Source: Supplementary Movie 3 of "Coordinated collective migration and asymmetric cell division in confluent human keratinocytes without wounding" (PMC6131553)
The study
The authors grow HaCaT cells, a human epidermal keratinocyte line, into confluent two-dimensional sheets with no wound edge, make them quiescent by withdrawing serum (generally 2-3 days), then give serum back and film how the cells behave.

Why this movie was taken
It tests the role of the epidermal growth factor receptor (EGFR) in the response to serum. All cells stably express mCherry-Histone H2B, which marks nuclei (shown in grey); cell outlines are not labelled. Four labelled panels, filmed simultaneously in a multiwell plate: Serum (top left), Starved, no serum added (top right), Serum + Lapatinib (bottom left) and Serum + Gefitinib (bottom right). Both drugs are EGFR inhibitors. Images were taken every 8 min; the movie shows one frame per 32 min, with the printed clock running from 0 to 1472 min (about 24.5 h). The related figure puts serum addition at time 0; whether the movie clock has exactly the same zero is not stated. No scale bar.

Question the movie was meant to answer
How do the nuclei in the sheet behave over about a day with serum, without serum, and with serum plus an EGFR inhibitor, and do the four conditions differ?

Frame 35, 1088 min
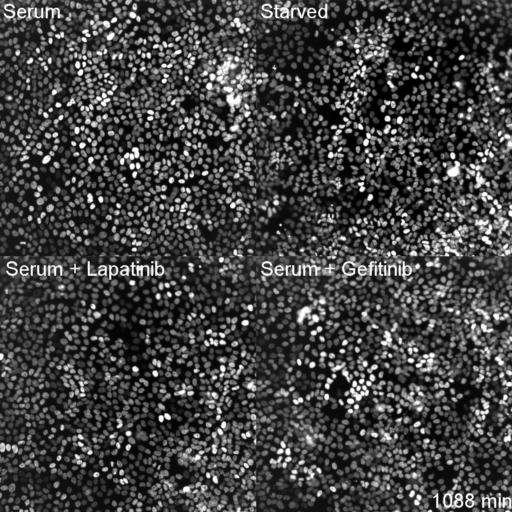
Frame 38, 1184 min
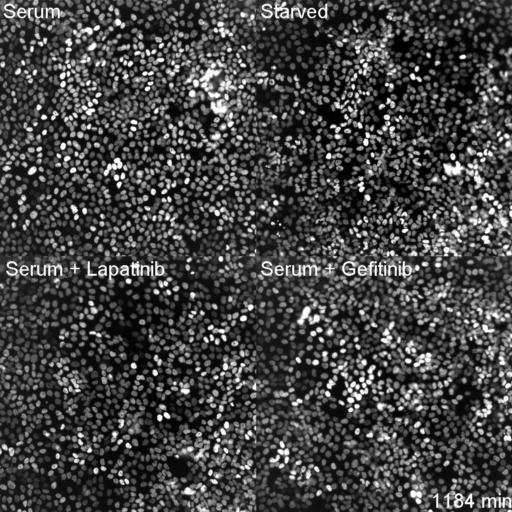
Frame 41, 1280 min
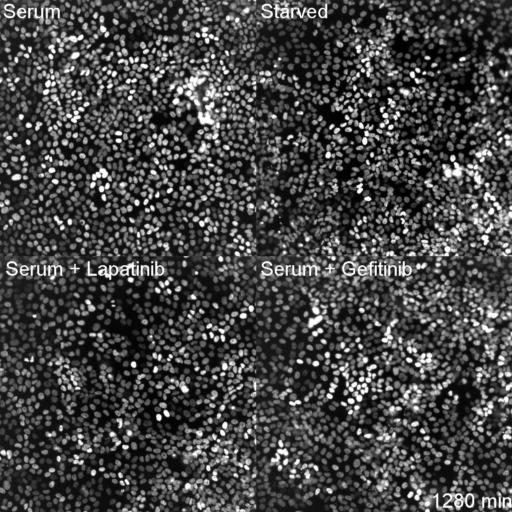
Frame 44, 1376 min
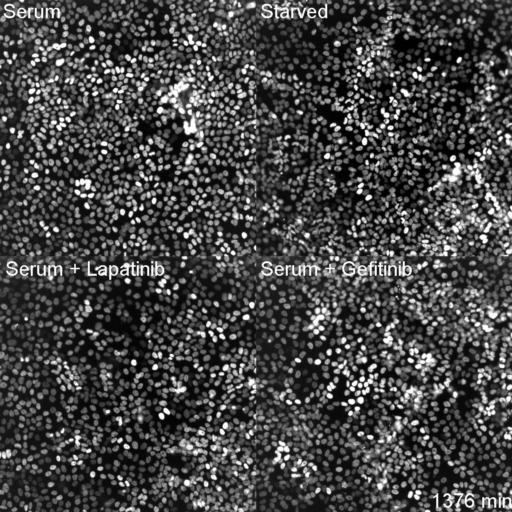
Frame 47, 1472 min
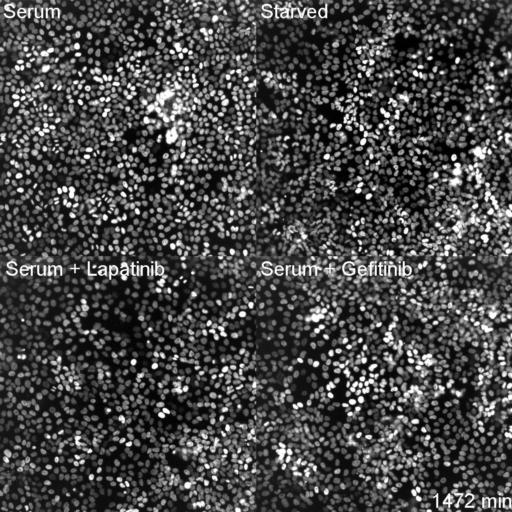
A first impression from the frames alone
Rosette of thin nuclei appears inside the moving sheet within about an hour. Seen: at 1472 min many narrow, bar-like nuclei lie like spokes around a common centre. No such rosette is evident there at 1408 min, and the surrounding layer keeps flowing. Inference: neighbours may be pulled toward a new contraction or extrusion site, so a flowing sheet could still make local contractile foci like those in the starved sheet. Alternatively it is a locally synchronous patch of metaphase plates or anaphase pairs at the late division rise. Each would be notable: a tension rosette within flow, or spatially clustered mitosis. One frame cannot decide.

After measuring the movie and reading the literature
The "rosette" is two neighbouring cells dividing
The spoke-like patch of thin nuclei in the last frame contains two neighbouring cells separating their chromosomes, probably a third about to do so, and ordinary oval nuclei; a strong pull toward a centre was not seen, but a weak one could not be tested.

First, the limit: I could not show that my convergence measures would detect a contraction at this spot. An imposed 5% contraction reached only the 13th percentile of the field, and at 10% tracking failed. The case below rests on what the bars are, not on proof that nothing pulls.

The thin bars are real, present in frame 47 and absent in frame 45. In 2 of 2 cases a pair of parallel bars replaces one C- or ring-shaped nucleus seen 32 min earlier, itself an oval nucleus before that. This is prophase followed by anaphase. The two bars together carry 82% and 107% of the precursor's H2B signal; an undivided neighbour kept 97%. A single third bar is probably a metaphase plate. The other spokes are elongated interphase nuclei, some already so in frames 42-46.

The wheel shape is weak in frame 47: 18% of positions in the sheet are at least as radial. Against me, the patch was more radial than most places in four of the five preceding frames, although always below what shuffled orientations reach somewhere in the field. Flow divergence was also low in the last step (2nd percentile) and in 43-44 (6th), but not between. Neighbour distances stayed at 9.8-9.9 px, and the central nucleus neither condensed nor left. A weak pull in addition to the mitoses remains possible.

Are the mitoses clustered? Of 13 pairs I marked, 9 have a condensed precursor, 1 had already separated, 2 are unclear and 1 was wrong. Among the 9, two couples lie within 15 px (p=0.048, a cut chosen afterwards); three other statistics give p=0.11-0.37. Using all marked events, p is 0.13-0.44. That is one field and does not establish local synchrony; its cause is untested.

The source paper already reports the process. Mitosis is near 1% at 24 h and about 4% at 28 h after serum (Fig. 1c); this clock ends at 24.5 h. It describes the U-shaped prophase (Fig. 4b; Supp. Figs 4a and 5). Neighbouring mitoses are visible in Movies 13 and 14; Movie 2's serum panel ends too early to test. What is left is only the adjacency of two divisions in one frame.

The 8 min frames around and after 1472 min, not in this file, would settle the fate of the third bar and any late extrusion.

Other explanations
1. Weak contraction or early extrusion site in addition to the mitoses (about 5%; as the explanation of the bars themselves, about 1%). For: divergence at the 2nd percentile for 46-47; radial score higher than most positions in frames 42 and 44-46. Against: neighbour distances unchanged, central nucleus persists through frames 42-47 without condensing or leaving, C shape to bar pair is not squeezing. Tests had low power.
2. Locally synchronised mitosis beyond chance (about 10%, compatible with the main explanation). For: among the 9 back-traced pairs, 2 couples lie within 15 px, null mean 0.38, p=0.048 (0.072 with a tenth pair); the 15 px cut was chosen after seeing the data. Against: the other statistics on the 9 give p=0.37, 0.11 and 0.14; 13 pairs give p=0.22-0.44, 22 events with plates p=0.13-0.16, and three events within 14 px occur in about half of random draws. One field, hand annotation not blinded.
3. Blur, processing or display artefact (under 1%): adjacent nuclei unchanged and stages follow in order.

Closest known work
PMC6131553 (source, opened) is nearest: same cells, same serum-triggered mitoses and U-shaped prophase. Left over here: only that two such mitoses are adjacent in one frame, with no test of clustering found in the paper. PMC7349681 (opened, passages): neighbours elongate during apoptotic extrusion; here the paired bars are chromosome sets and no cell is seen leaving. PMC6381790 (not opened, abstract opening only): stress and shape cue and orient mitosis in Xenopus tissue; a possible cause, untested here.

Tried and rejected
An automatic thin-bar detector (Serum panel 13 to 103 objects over the movie) also picked up gaps and interphase nuclei and missed real bars; replaced by hand marking, which itself had at least 1 false pair of 13. Automated linking failed at the rosette for 46-47, and a synthetic-contraction control failed there too; repeated on 45-46 it showed low sensitivity. The bright cluster as positive control was weak because the measuring point was fixed. Other panels by eye at frame 47: no comparable group of pairs in Starved or Gefitinib or Lapatinib, where one ring nucleus in frame 46 is followed by a bar pair.

